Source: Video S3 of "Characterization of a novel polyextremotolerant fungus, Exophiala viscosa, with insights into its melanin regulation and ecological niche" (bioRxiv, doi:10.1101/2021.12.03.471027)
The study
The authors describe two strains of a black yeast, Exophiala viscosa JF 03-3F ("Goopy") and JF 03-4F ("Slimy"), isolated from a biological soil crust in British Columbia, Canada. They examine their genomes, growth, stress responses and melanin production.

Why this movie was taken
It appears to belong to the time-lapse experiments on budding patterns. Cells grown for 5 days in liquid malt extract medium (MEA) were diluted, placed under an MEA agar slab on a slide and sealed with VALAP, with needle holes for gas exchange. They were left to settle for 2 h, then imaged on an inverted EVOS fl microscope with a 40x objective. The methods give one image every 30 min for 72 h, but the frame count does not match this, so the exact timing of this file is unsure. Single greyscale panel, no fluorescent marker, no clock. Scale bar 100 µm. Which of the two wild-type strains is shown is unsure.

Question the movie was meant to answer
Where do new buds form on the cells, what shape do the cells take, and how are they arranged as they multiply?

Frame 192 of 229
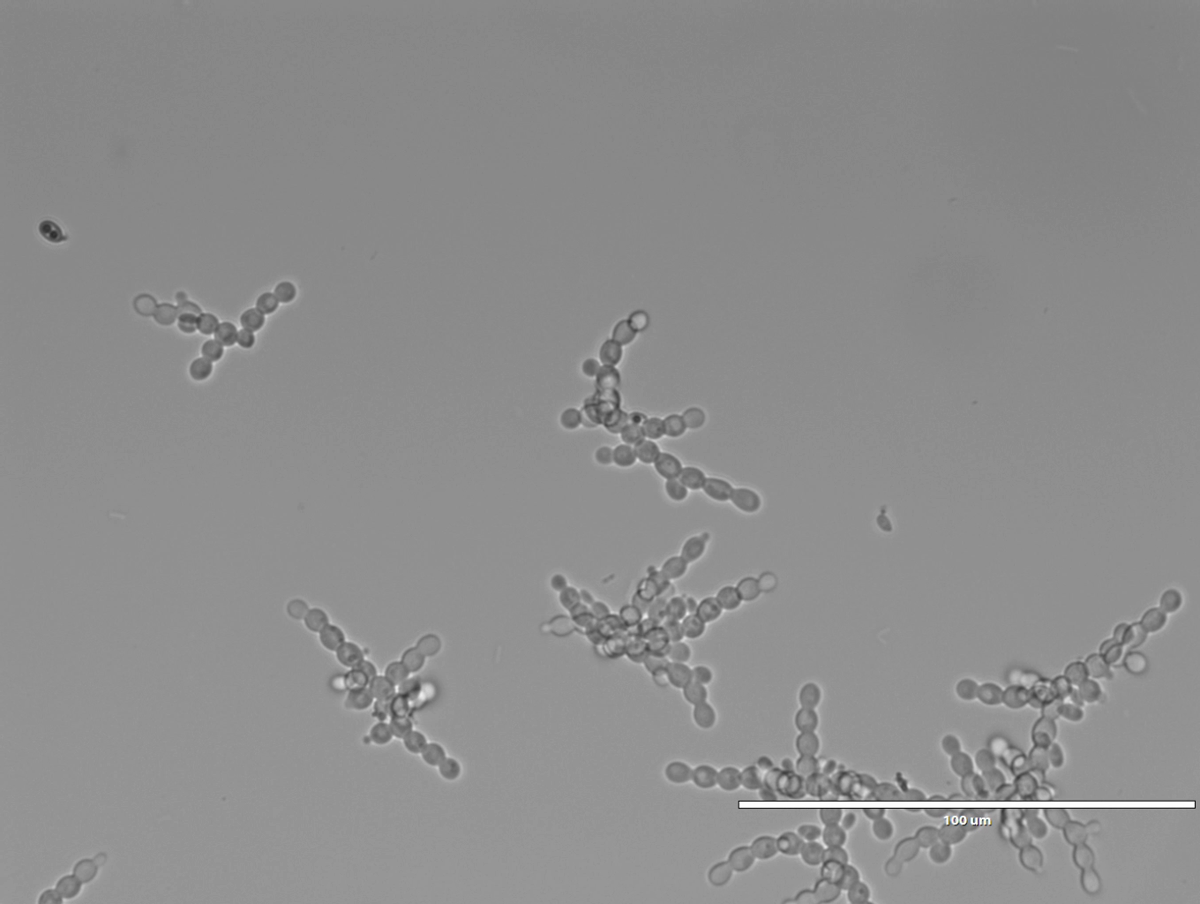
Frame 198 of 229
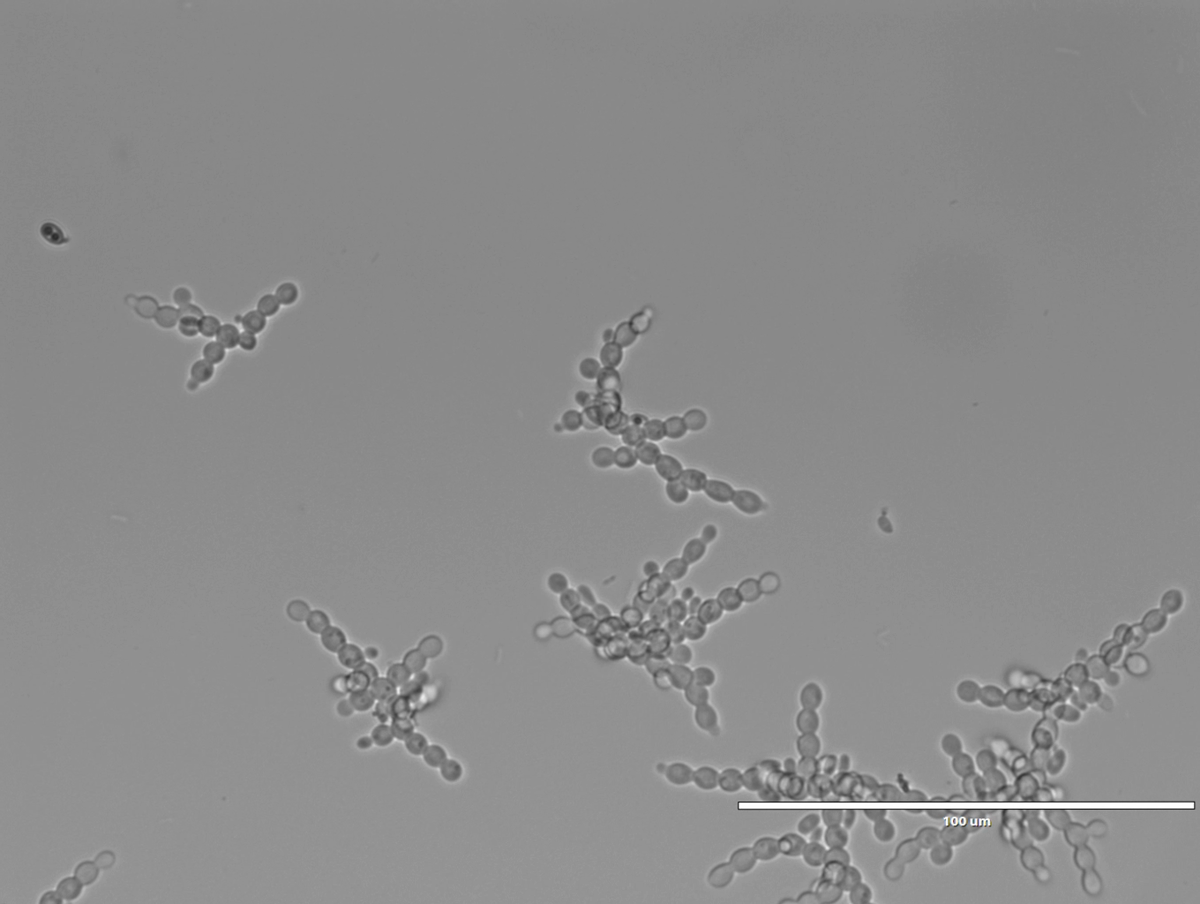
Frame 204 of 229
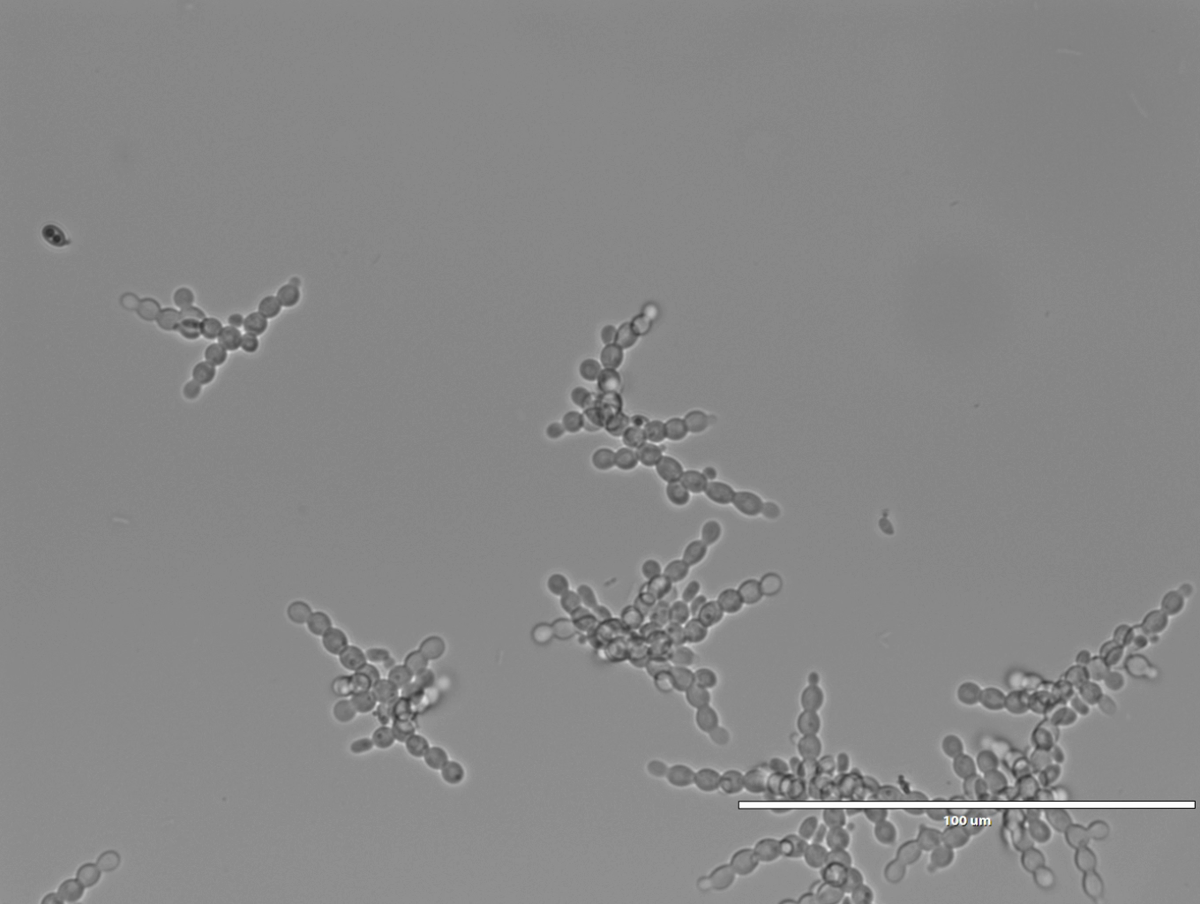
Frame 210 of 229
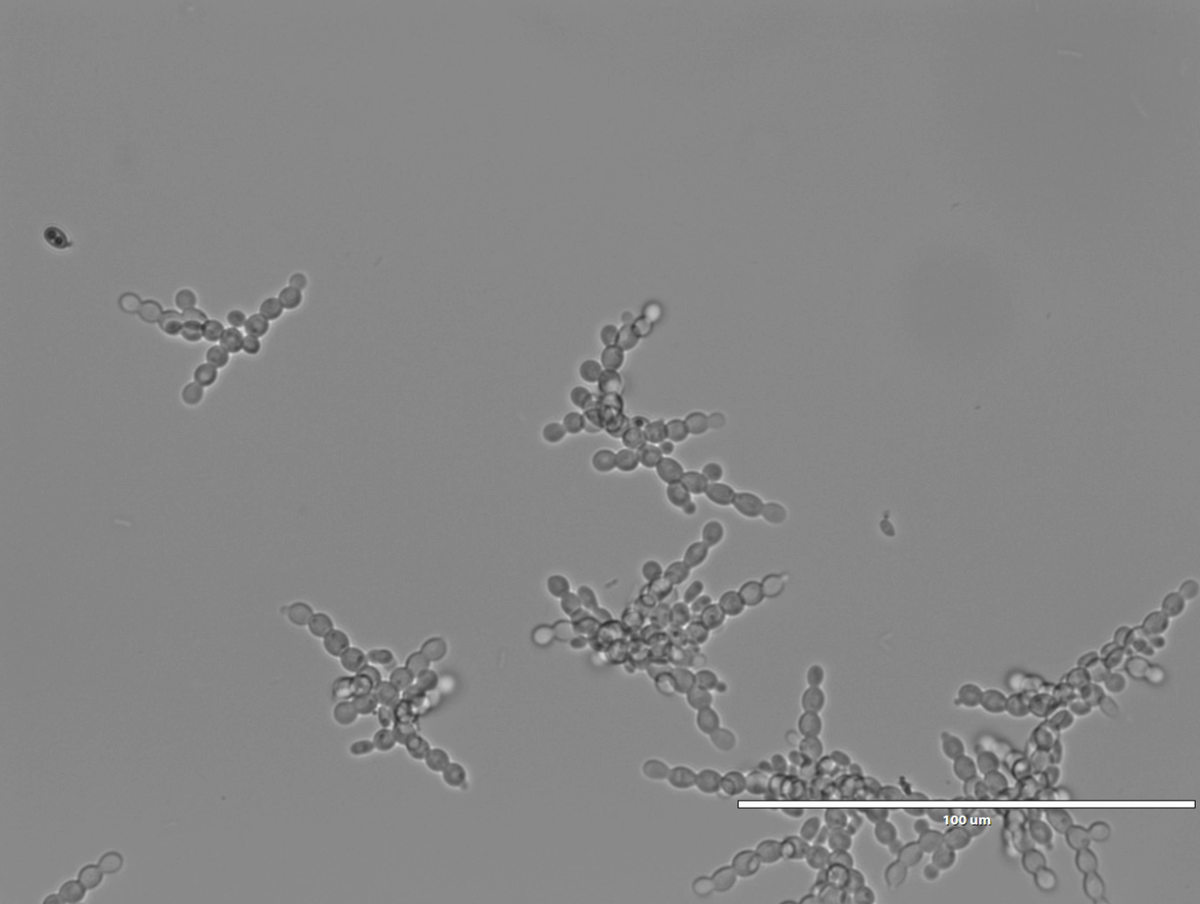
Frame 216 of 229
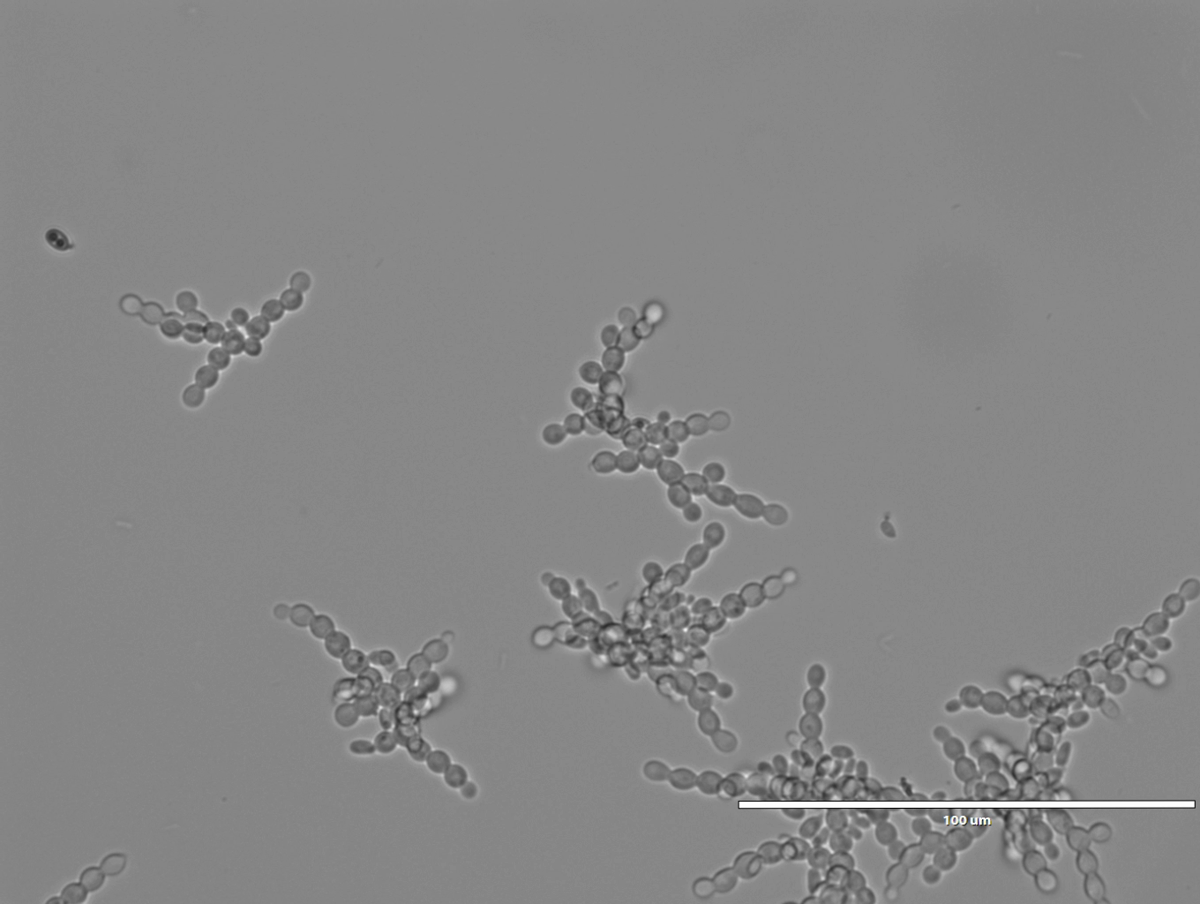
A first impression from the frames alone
One site on an old cell makes two narrow cells in succession. Seen: a flank bud fills out into a narrow oval, one of them facing open space. A second small bud then appears at the same place and the first oval swings aside. By the end two narrow ovals, about 5 by 2.5 µm for the second, lie side by side. Chain cells are nearly 5 µm wide, and each earlier bud whose neck was visible used a fresh site. Known: Exophiala has annellidic cells that make conidia successively at one point (PMC9836470). Inference: cells that first built chains as yeasts may have switched to making conidia, without first forming hyphae. Two adjacent sites, or squeezing by neighbours, remain possible.

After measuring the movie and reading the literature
Late narrow buds emerge repeatedly from one spot
After building chains of round cells, this black yeast begins to make slim oval cells, and in 2 of 9 sites that could be followed (each in a different colony) a second slim bud clearly starts where the first was attached, much as related fungi make spores, though whether these are spores is untested.

What cannot be tested here comes first: there is no scar staining, electron microscopy, z-stack or detachment assay, so "annellidic" and "conidium" remain inferences.

For most of the movie the fungus builds chains of round cells about 4.5 µm wide. Late on, slim ovals about 5 by 2.4-3.2 µm appear while tips keep adding round cells.

The reported event is real. A round side cell puts out a slim bud into open space at frame 187. At frame 217 that bud lies rotated aside and a new one sits at its old neck. The two directions agree within 5-10°, 0.2-0.4 µm at the surface. A terminal cell in another colony repeats the sequence with a 10° offset, about 0.5 µm, though only in the last image. As a control, two known different sites on one cell measure 65° apart, repeatable within 0.5° when the mother is well fitted. So the buds share a locus or sit immediately beside it. The 10° offset is larger than the repeatability, and two touching sites remain possible.

Of 9 slim first buds followed for four or more images, 2 clearly show re-use, 3 probably and 4 cannot be resolved. Some evidence goes the other way: one chain cell appears to bear two small buds about 2.7 µm apart, one pair comes from two mothers, and some ovals at a probable site fit 3.0-3.5 µm wide, so slim and round may grade into each other.

Three corrections: the file holds 39 distinct images, each shown six times, so the swing was not filmed; the mother is young; and the bud is at her distal pole, about 177° from her parent.

Squeezing does not explain the clear cases, which grew into open space. Exophiala is characterised by annellidic cells making slimy conidia of this size. Fig 6 uses this movie's centre colony as JF 03-3F. Fig 4N shows the same field at hour 65, crowded with stacked slim ovals, without comment, while the text reports no asexual structures. Liquid-grown cells of both strains also bear small ovals at their poles, so this may be a return to liquid-style budding. S4 appears to end near 50 h, too early to serve as a control; Fig 5N, the other strain at 60 h, shows no such massing.

Conclusion: successive budding at the same or an adjacent locus at 2 of 9 sites is likely (85%), ordinary for the genus, and worth following because the paper reports no asexual morph.

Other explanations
1) Two adjacent sites (sympodial cluster), about 30%. For: R's 10° shift exceeds the 0.5° repeatability; scars unresolved. Against: offsets are only 0.2-0.5 µm, and a small new bud may simply tilt away from the displaced oval.
2) Second cell budded from the base of the first oval, under 5%. Against: bud 2 abuts the mother with a bright gap between ovals at A im38 and R im38.
3) Squeezing by neighbours as the cause of slimness, about 10%. Against: A and R bud 1 and the L-top bud grew slim in open space. For: most other ovals are crowded, and some widen to about 3.5 µm.
4) Artefact, under 2%. Duplicate frames affect timing only.
5) Return to ordinary liquid-style budding rather than sporulation, about 55%, compatible with the main explanation. Figs 4M and 5M show small ovals, some in V pairs at one pole, in liquid.

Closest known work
PMC9836470 (opened, passages) is nearest: Exophiala is characterised by annellidic cells making slimy heads of conidia; E. yunnanensis conidia 2.9-4.8 x 1.8-3.3 µm, loci at tips and lateral. Same: size, shape, lateral loci. Differs: hyphal, still images, other species. PMC10866521 (opened, passages): E. chapopotensis, annellidic hyphae and conidia; table of sizes in relatives. Differs likewise. PMC10411609 (opened, passages): published source, same strain; asexual morph not observed. PMC10512279 (search listing only): Hortaea werneckii time-lapse, switch between fission and budding. Left as new: a filmed sequence at 2 sites, on round chain cells of JF 03-3F, of a slim bud displaced and followed by another at the same or an adjacent point.

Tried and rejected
Upper-flank oval of the claimed colony: second outline, site unresolved. Top of the site A mother: second slim cell, but the first overlaps old debris; the new bud could belong to A's mother at another site, which would count against a single locus. Upper-colony pair: two mothers. Bottom- and right-colony pairs: necks hidden. Upper-left colony near 238,320: the two buds appear to come from different cells. Ellipse fits on overlapped cells discarded: lower arm im35 and im38, T mother im31; at the site near 1080,655 several fits jump, so no angle is given. First fitting script printed nothing, rerun as a check. Literature listings showed no filmed Exophiala case; a check found the published version.

